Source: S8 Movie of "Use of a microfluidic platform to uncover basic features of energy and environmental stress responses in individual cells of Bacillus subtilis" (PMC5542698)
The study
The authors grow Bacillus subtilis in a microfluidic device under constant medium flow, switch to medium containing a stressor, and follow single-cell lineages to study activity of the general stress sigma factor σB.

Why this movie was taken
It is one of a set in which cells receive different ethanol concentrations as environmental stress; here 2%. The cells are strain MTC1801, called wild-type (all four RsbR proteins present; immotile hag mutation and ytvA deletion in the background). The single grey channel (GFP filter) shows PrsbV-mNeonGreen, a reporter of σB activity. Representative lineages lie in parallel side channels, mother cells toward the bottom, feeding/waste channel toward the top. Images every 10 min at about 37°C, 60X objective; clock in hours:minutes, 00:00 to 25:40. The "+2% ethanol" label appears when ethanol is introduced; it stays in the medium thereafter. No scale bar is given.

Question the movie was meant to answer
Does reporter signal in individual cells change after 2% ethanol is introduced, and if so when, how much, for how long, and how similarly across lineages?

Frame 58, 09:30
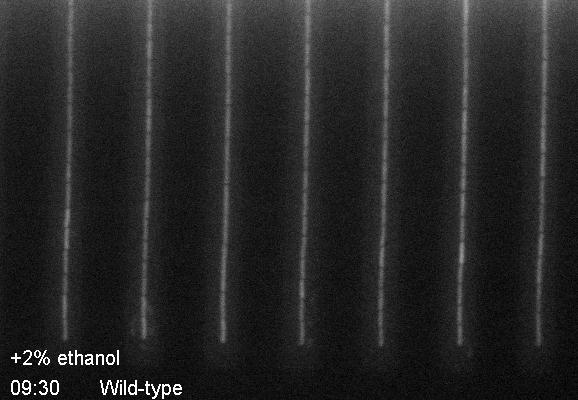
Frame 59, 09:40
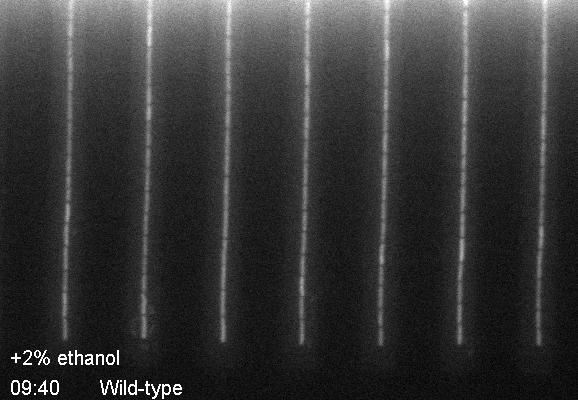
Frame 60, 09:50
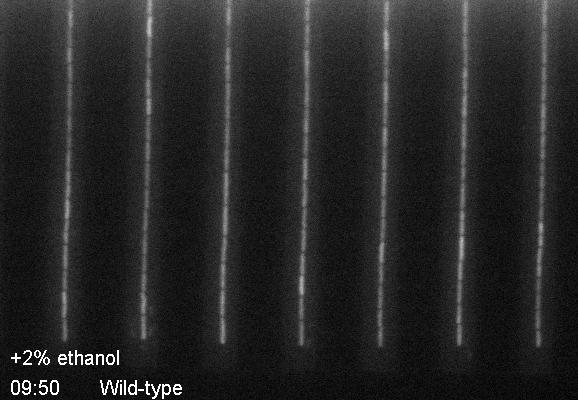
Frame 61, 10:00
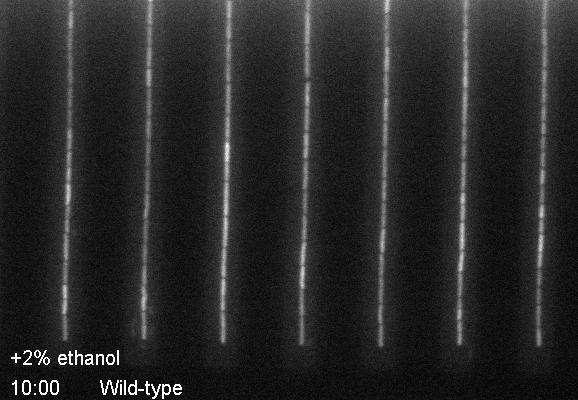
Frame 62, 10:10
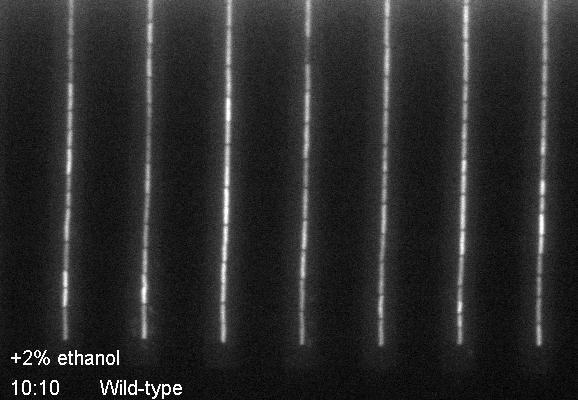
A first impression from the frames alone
Growth nearly stops for about 20 minutes while the feeding-channel glow swells and clears, which suggests a flow stall at the switch. Cell boundaries that had moved about a quarter farther out every 10 min move only 3-4% in 09:30-09:40 and again in 09:40-09:50. Growth then passes through an intermediate rate and is fully recovered by 10:10-10:20. Diffuse light at the feeding-channel end is already raised at 09:30, peaks at 09:40 and has fallen by 09:50, just as the cells pause. Inference: flow may have slowed, so exported cells accumulated near the outlets and nutrient or oxygen briefly fell. This accounts for both the glow and a fully reversible pause. The notes say the 1% and 4% companion movies lack such a pause, so a simple dose effect of ethanol is unlikely. If so, the shared pulse follows a compound disturbance and not 2% ethanol alone. A real, rapidly adapted ethanol shock remains possible.

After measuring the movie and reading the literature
Growth stops briefly around two medium switches
Around the switch to 2% ethanol, bacteria in two of six movies almost stopped growing for about 20 minutes and then recovered with ethanol still present, while four movies at equal, lower or higher doses showed no such pause, so a plumbing disturbance is likelier than the ethanol dose itself, although flow was never measured.

What cannot be tested comes first: no flow record, red channel, mock switch or repeat run is available, so the cause of this event is inferred.

The pause itself is seen clearly. In a dead-end channel, growth pushes each cell boundary outward by a constant fraction, so that fraction measures elongation. In the wild-type 2% ethanol movie, 7 of 7 lineages drop from about 0.23 per 10 min to 0.035-0.065 and then 0.03-0.04 between 09:30 and 09:50. The average then passes through 0.125 and 0.185 and has recovered by 10:10-10:30. The glow at the feeding end is real but essentially one frame: 3.2-fold at 09:40, 1.2-fold at 09:50.

One of five comparison movies repeats the pause. RsbRD-only at 2% stops in 5 of 5 lineages and recovers along a similar course, but it starts at the label, 30 min earlier, and has no glow. Wild type at 1% and 4%, ΔrsbU at 2% and RsbRA-only at 2% do not pause as populations; a single flagged RsbRA-only lineage had moved off the closed end. Half of the 2% movies and the only 4% movie speak against dose as the sole cause. A manual switch of clips and pumps is the simplest common factor. Two results weaken a plain flow stall: the second pause lacks a glow, and apparent reporter production continued during it. A strain- or run-specific ethanol shock is not excluded.

The source paper plots a trace of this. S6 and S11 Figs contain division-time bumps near the switch in wild type 2%, and S6 has them in RsbRD-only 2%, while wild type 4% has none. The text attributes slow growth to the cost of the response, which does not explain a pause missing from movies with strong pulses.

Does it matter for the stress signal? The wild-type pulse stands: RsbRA-only and 4% wild type pulse without pausing, and the same group reproduced the wild-type result. The RsbRD-only spike is more doubtful. All 5 lineages brighten one step after growth begins to stop, and the 2022 follow-up could not reproduce the spike; its Methods list flow stoppage as a suspected cause of spurious activity. But RsbRB- and RsbRC-only populations also rise at about time 0, and a rise of 1.3-2.0-fold survives when growth is held near its earlier rate. A contribution from the disturbance is possible, at about one in three. Flow records or the unopened RsbRB-only 2% and RsbRC-only 4% movies would be the next test.

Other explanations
1. Rapidly adapted ethanol shock, about 15%. For: both pauses are in 2% movies and near the reporter rise; S8's begins not long before nominal arrival; labels may not mark equal delays. Against: absent in WT at 4% (0 of 6 lineages), ΔrsbU 2% (0 of 4) and RsbRA-only 2% (0 valid of 7); S6 Fig has no bump for WT 4%. Not excluded.
2. Cooling on opening the enclosure, about 7%. For: valves are inside it, S14 starts at the label. S14 sharpness falls 0.177 to 0.153, which could be defocus or brighter, wider cells. Against: S8 pauses 30 min after the label with unchanged sharpness.
3. A clump or bubble passing along the feeding channel: a sub-type of the supply disturbance; fits the one-frame glow; not separable.
4. σB activation slowing growth, as the paper proposes in general, <5% for this pause: RsbRA-only 2% and WT 4% pulse without it, and in S8 growth recovers at the reporter peak.
5. Analysis or duplicate-frame artefact, <2%.

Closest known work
Nearest opened: PMC9765535 (Hamm 2022, same platform). Same: WT and single-RsbR strains in 2% ethanol; flow stoppage and clogs named as sources of suspected spurious activity; WT and RsbRA-only pulses reproduced; RsbRD-only initial spike not reproduced. Different: the passages read do not describe a growth pause or tie the 2017 spike to one.
PMC5542698 (source, opened): smoothed division-time bumps, not discussed as an event.
PMC10900884 (opened): no growth pause in the passages found.
Listings only, not opened: PMC13639054 and PMC9719910, E. coli growth responding at once to nutrient loss or spent medium.
Left as new: the step-by-step 20-min arrest in S8 and S14, its absence in four movies, and its overlap with the RsbRD-only spike.

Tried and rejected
Glow as general marker of the pause: rejected (0 of 5 other movies, including S14). Frame-58 glow as special: rejected, the 1% movie has a similar small rise. Dose as sole predictor: not supported. Depth gradient of arrest: none resolved. Image registration: unreliable in several movies, not used. S8 reporter onset at frame 59 (6 of 7 lineages) coincides with the glow frame, so it is not used as an onset. Isolated low fits rejected: S14 step 47>48 at correlation 0.34; S14 lineage 2, detached from the closed end, gives false low steps from frame 50, although at 55>57 it agrees with the others. My earlier claim that the RsbRD spike flattens to about 1.5x was too strong: the per-lineage test shows it depends on the growth rate assumed. Literature searches 27 and 28 gave nothing closer. RsbRB-only 2% and RsbRC-only 4% movies not opened (limit of five).

